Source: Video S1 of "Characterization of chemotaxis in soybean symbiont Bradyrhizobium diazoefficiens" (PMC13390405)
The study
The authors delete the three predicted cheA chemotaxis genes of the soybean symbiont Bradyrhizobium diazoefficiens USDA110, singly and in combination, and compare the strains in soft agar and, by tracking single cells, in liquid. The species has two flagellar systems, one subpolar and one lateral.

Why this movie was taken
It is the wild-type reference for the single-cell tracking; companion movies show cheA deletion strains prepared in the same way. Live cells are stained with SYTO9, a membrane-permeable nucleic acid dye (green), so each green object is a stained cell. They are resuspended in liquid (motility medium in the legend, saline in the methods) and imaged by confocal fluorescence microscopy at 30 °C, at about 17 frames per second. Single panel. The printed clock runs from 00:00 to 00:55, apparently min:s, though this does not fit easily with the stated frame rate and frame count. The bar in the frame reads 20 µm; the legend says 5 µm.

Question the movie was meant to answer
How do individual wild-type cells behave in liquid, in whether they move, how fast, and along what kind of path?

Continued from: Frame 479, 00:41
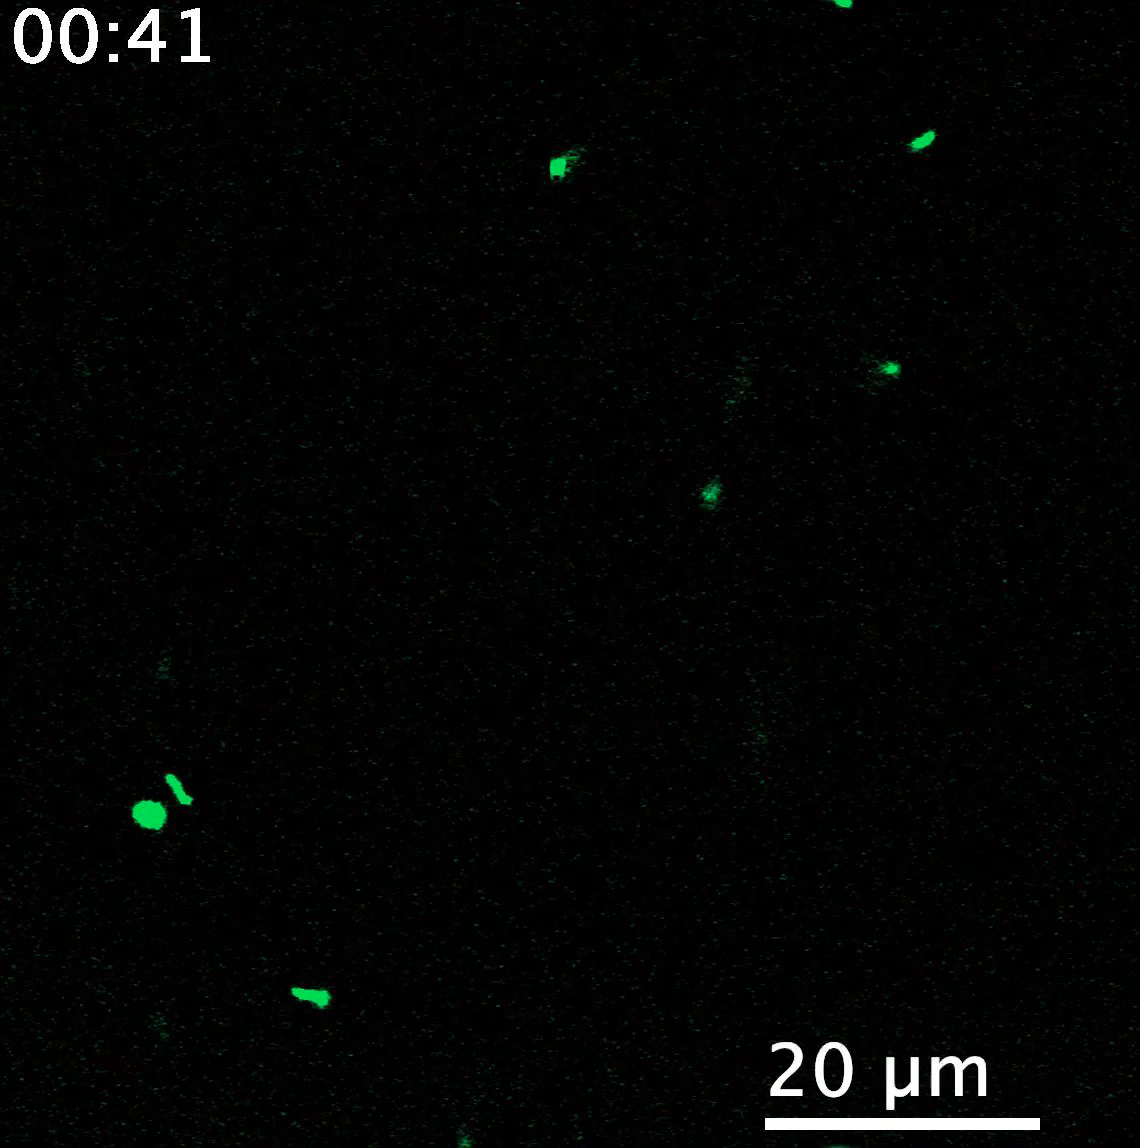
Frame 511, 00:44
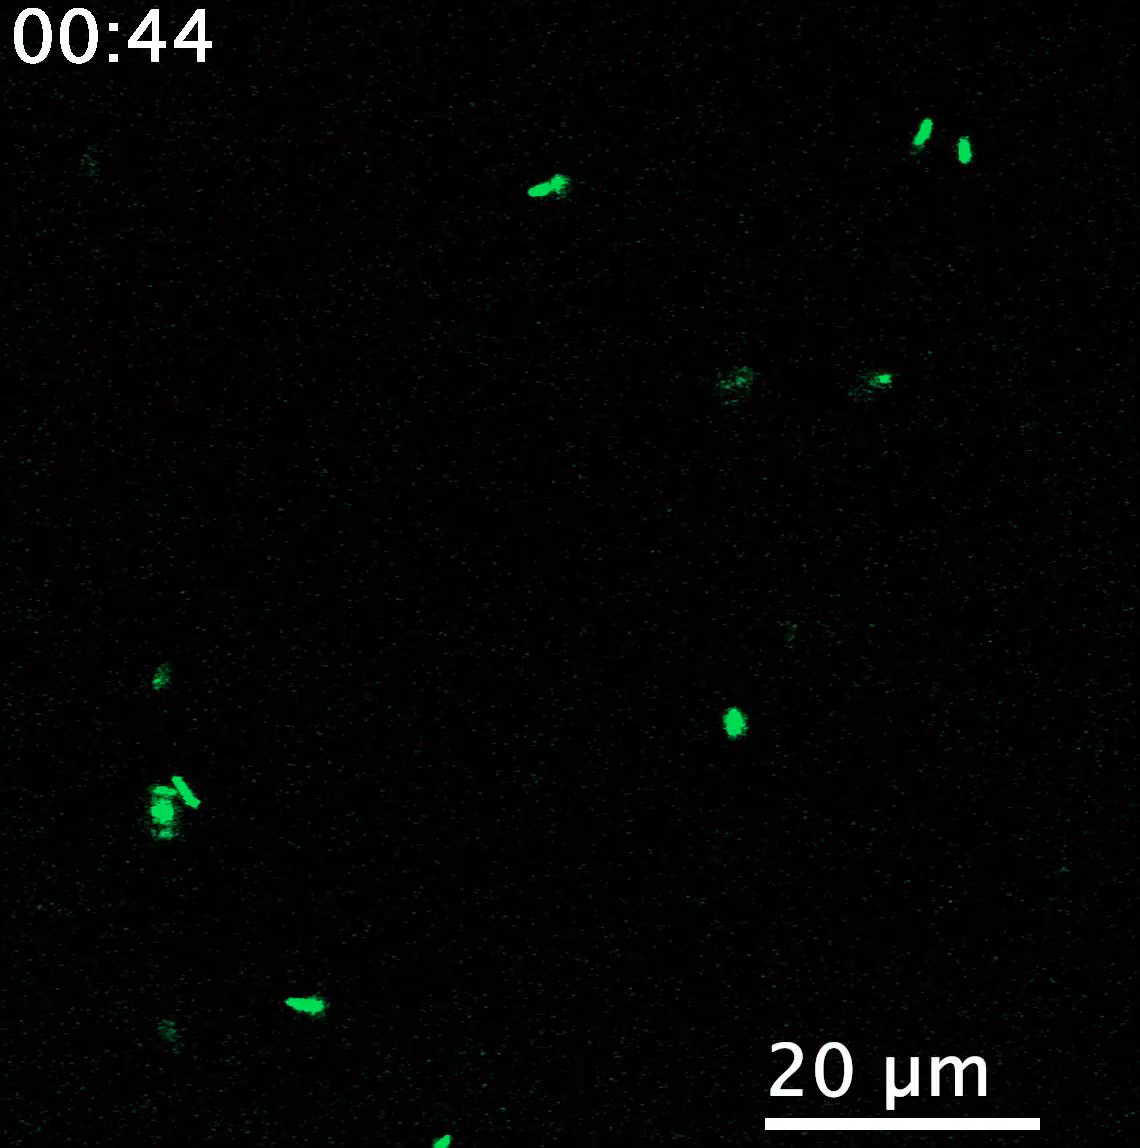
The wild-type population at this depth is now mostly non-swimmers. The faint swimmer right of centre is lost within about half a second, another cell appears there only once, and the bright cell seen once at the right edge cannot be followed.

The best-tracked mover is a cell beside the slow rod at upper right. It takes successive steps of about 1.5–2 µm per half second, first down, then right and down around its neighbour. That is about 4 µm/s by the clock, or roughly 6 µm/s at the stated frame rate, above Brownian expectation, so weak or interrupted flagellar thrust is likely. Interaction with the neighbour or a nearby surface could also slow it. It may be the earlier top-edge cell, in which case calling that one diffusive was premature.

The slow rod near the top swings about 50–60° while shifting only about 1.5 µm, as a free non-swimmer would. Below centre, a cell sharpens within about 2 µm, best explained by drift in depth. The left pair's rod and the rod below barely turn, so loose attachment remains possible for them.

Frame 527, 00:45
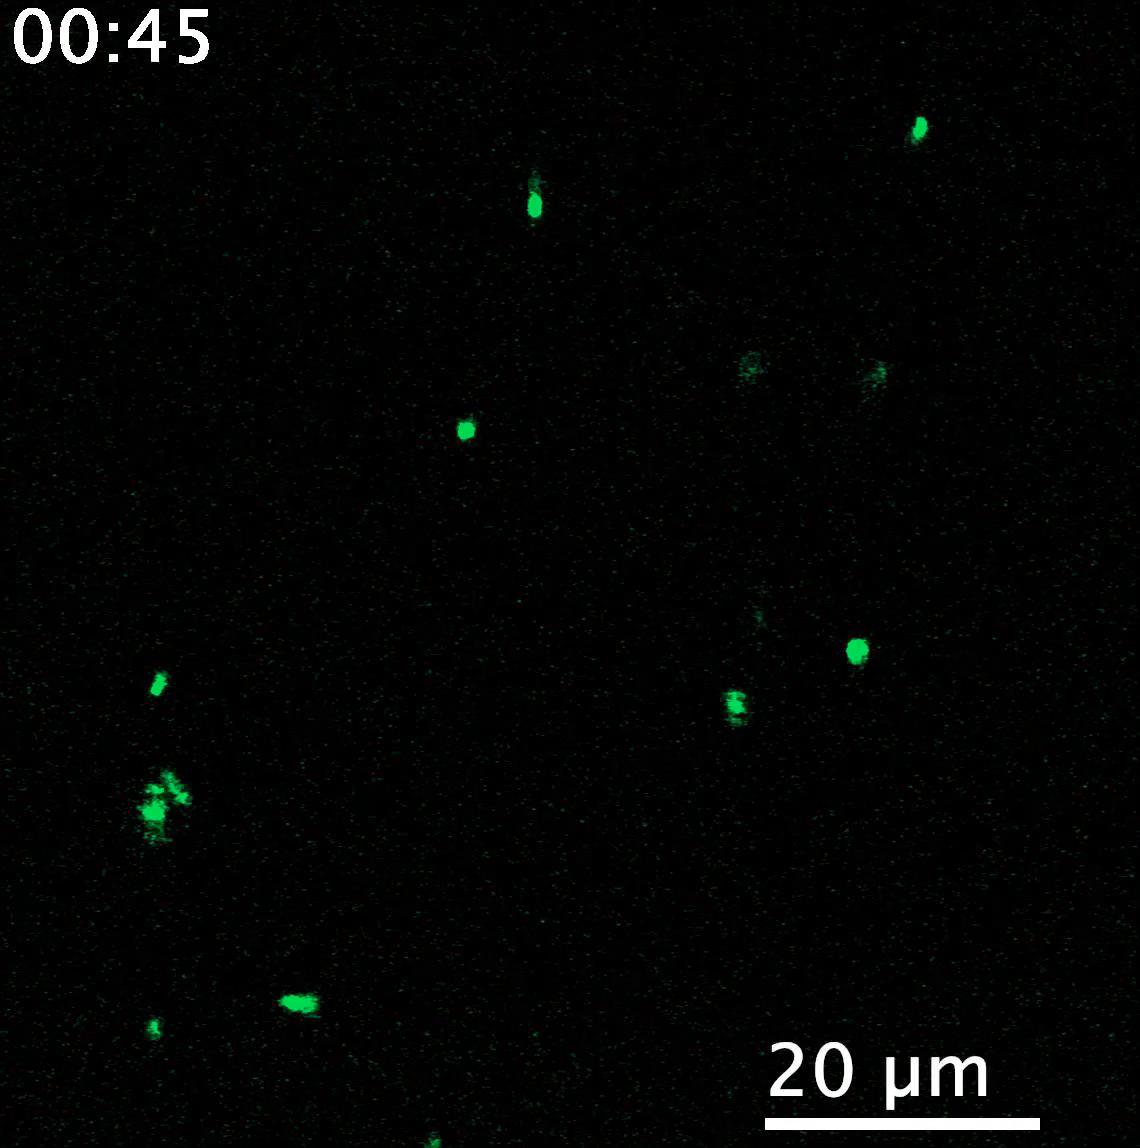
Wild-type swimming here shows up as brief crossings of the optical section. At right, one cell brightens and fades within about half a second while sliding roughly 4–5 µm downward, about 9 µm/s by the clock plus any unseen motion in depth, so it is probably a flagella-driven swimmer passing through focus. Two sightings left of centre lie about 20 µm apart within a quarter second. One cell would need some 100 µm/s, far above every other run, so two different cells are likelier. Right of centre, one cell holds position, then fades as another sharpens about 5 µm away. For a moment both are visible together, so these are two cells changing depth, not one cell dashing after a pause.

The rod near the top foreshortens, then swings nearly 90° within about half a second while shifting under 2 µm. Tilting through depth could produce this passively, but weak flagellar torque is possible, so my non-swimmer reading is less secure. The slow mover at upper right fades out, while several left-hand cells merely brighten or dim in place.

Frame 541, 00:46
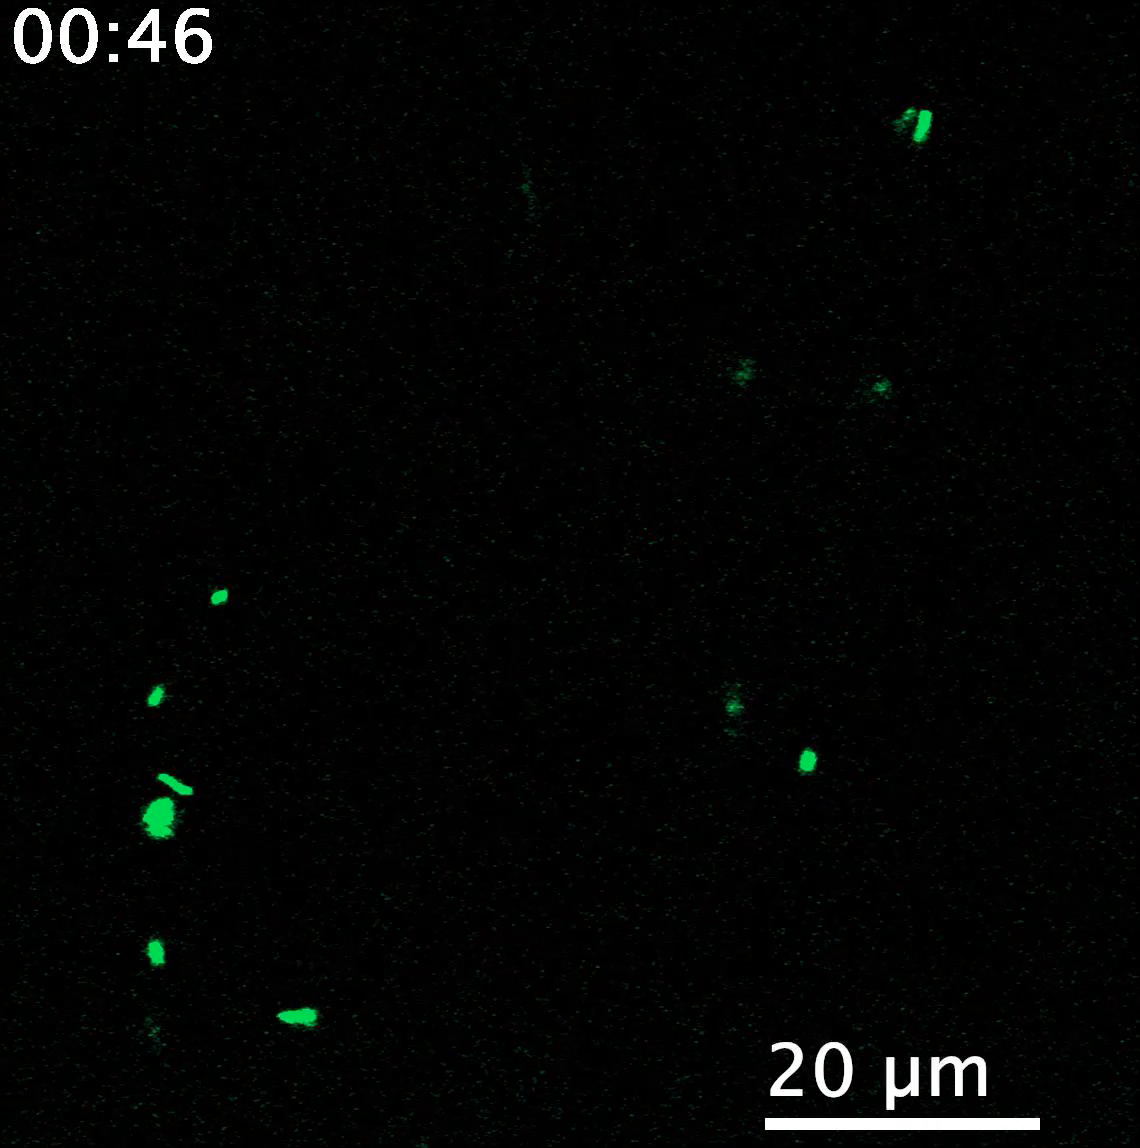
Swimming still appears only as brief crossings, while the slow wild-type cells mostly change depth together or singly. Below the bright pair, a cell appears faintly and sharpens as it moves about 4 µm downward in under a fifth of a second by the clock, near 25 µm/s, so flagellar thrust is likely if both sightings are one cell. Another cell appears in previously empty liquid above the leftmost rod, too late to track.

On the right, the bright cell fades and, after one very faint sighting in between, a cell sharpens about 8–10 µm below and holds within 1 µm. One cell making this dash would have to swim about 28 µm/s by the clock, faster than the other runs here, so another cell entering focus is at least as likely.

At upper right, a cell re-emerges 2–3 µm from the slow rod, shows itself briefly as a tilted rod, and ends about 1 µm away. It may be the earlier slow mover, still in this depth range; diffusion could explain this small approach. The left pair's two bodies sharpen together with little change in spacing or rod angle, again favouring a loose link or shared surface.

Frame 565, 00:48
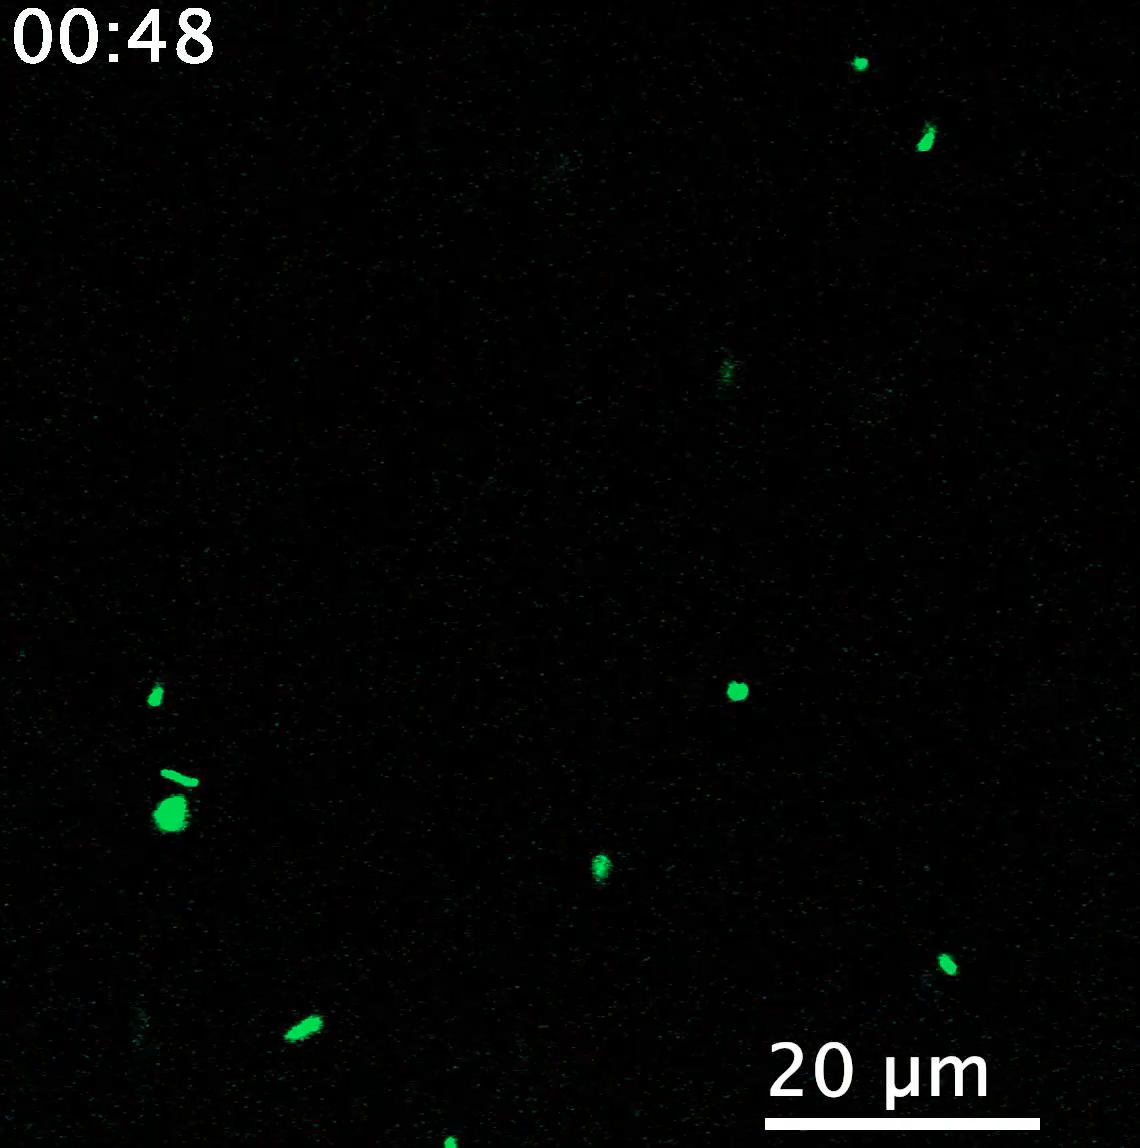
One wild-type cell shows a pause, a run and a second pause in a single track, the pattern expected if its flagellar motor stops or slows and then restarts. The right-hand cell that was holding still creeps about 1.5 µm, then runs roughly 16 µm down and left in three steps of 4–6 µm, bending its path by about 35° in the last. It then stays within 1 µm for about two thirds of a second and begins to dim. Its peak speed is about 16 µm/s by the clock, or 24 µm/s at the stated frame rate. Whether CheA signalling timed these changes needs the mutants.

The lower-left swimmer goes on about 11 µm, curving past the slow lower rod before vanishing, which confirms its thrust.

Beside the restarting cell, a faint neighbour re-brightens nearly in place. It stayed visible throughout as a separate slow cell, so it does not settle whether the earlier 8–10 µm dash was one cell or two. The slow lower rod turns by about 30° and barely travels, as a passive cell could. The upper-right rod's companion moves about 3 µm away and is lost.

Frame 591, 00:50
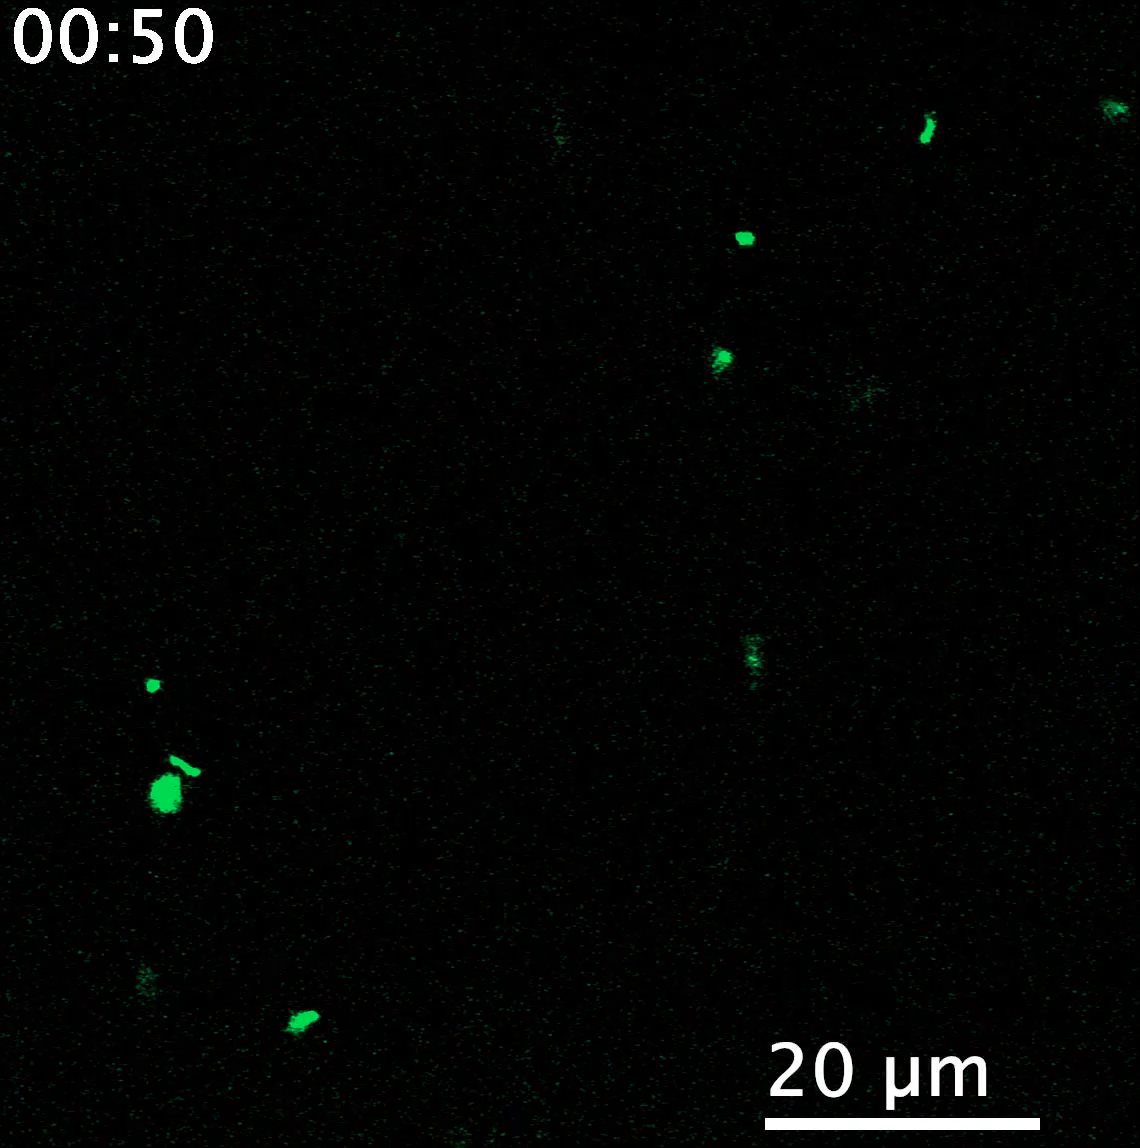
The wild-type cell that had paused below centre starts again, as expected if its flagellar motors recover thrust after a slow or stopped phase. It moves left about 10 µm while dimming, slows, shifts about 1.5 µm back to the right and is lost, so the slowing may be a second stop or motion into depth. Its peak is about 14 µm/s by the clock, or 20 µm/s at the stated frame rate. The sequence pause, run, pause, run is thus likely in one cell, though what triggers each change remains unknown.

Elsewhere, a cell appears above the lower rod and runs about 7 µm left and slightly down at about 14 µm/s by the clock, and others cross the top and lower right corners. A sharp cell right of centre is too brief to track.

The slow cells all shift in the same direction, toward the top edge, by about 0.5–3 µm over the interval. A weak shared drift of liquid or stage probably adds to diffusion, and it is much too slow to explain the runs. Over the movie so far the two bodies of the bright pair shift together far more closely than either does with other slow cells, so shared drift cannot account for their companionship and a link remains likely.

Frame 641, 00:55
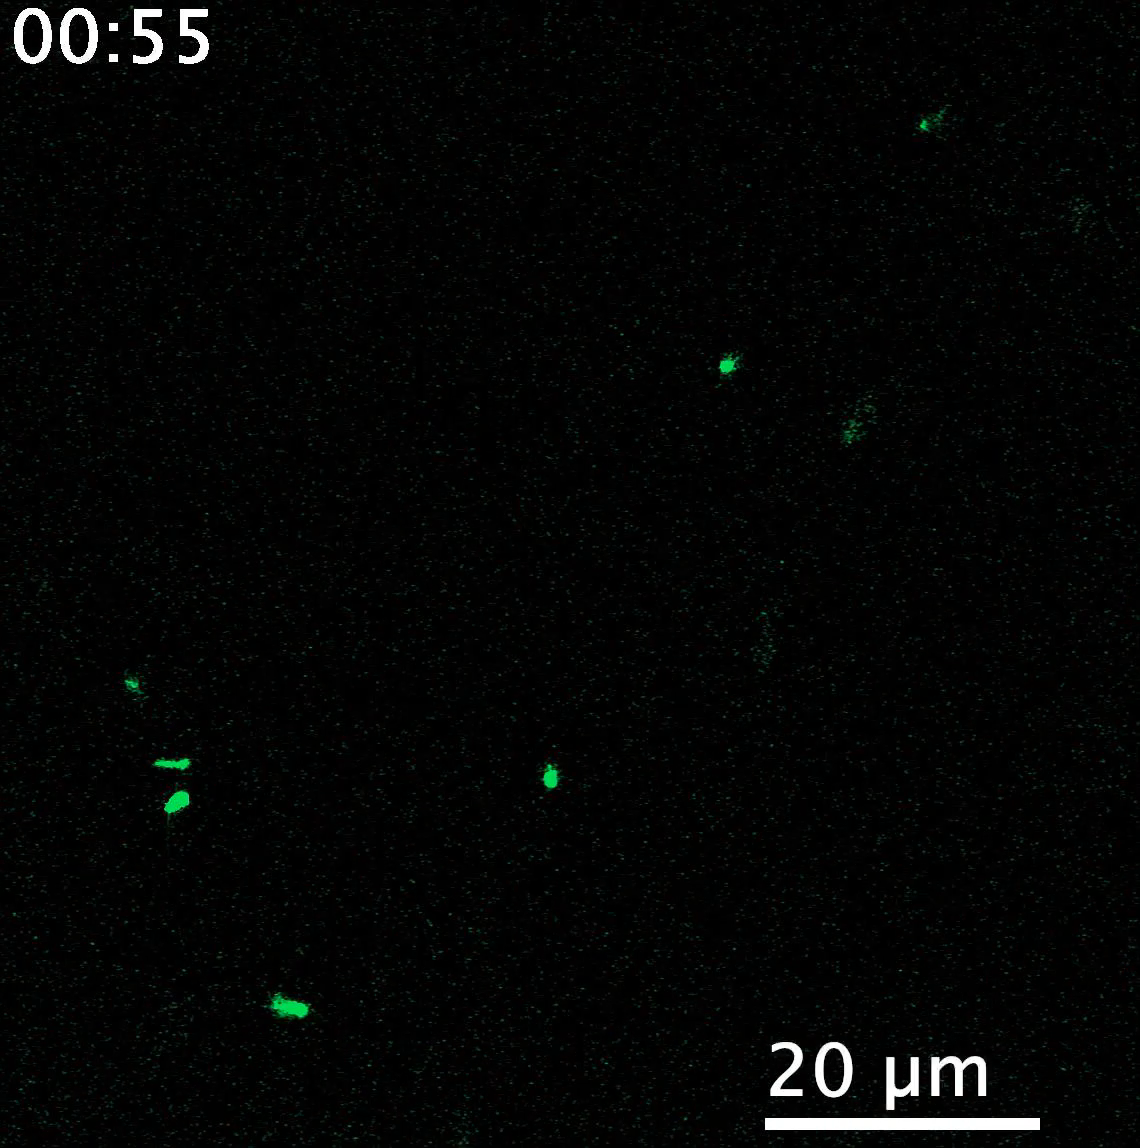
One wild-type cell now shows a run, a sharp turn and a pause in a single track, probably as its flagellar motors change speed or direction. It comes into focus near 00:53 after running about 14 µm down and left, turns through roughly 70–90° while its bright profile looks bent, and runs another 9 µm downward. It moves at about 17–21 µm/s by the clock (25–31 µm/s at the stated frame rate). It then dims, holds within about 1 µm for a quarter of a second and is last seen leaving in yet another direction. A cell that brightens farther down, shifting only about 1.5 µm, lies too far away to continue this track and is probably another cell entering focus. Near 00:51 one swimmer leaves by the left edge after about 10 µm, while another cell below centre drifts only about 4–5 µm.

The slow cells now move in different directions by about 0.5–2 µm, so the shared drift did not persist. The companion rod turns about 30° and the lower rod also reorients, so rigid attachment is unlikely. The bright pair separates slightly but stays within about 3 µm, as it has throughout, so a loose link is still the simpler reading. Its brightest member shrinks to a compact, elongated profile, suggesting that depth and heavy staining exaggerated a single cell. Run length and turning frequency remain unresolved, as cells soon leave the section.

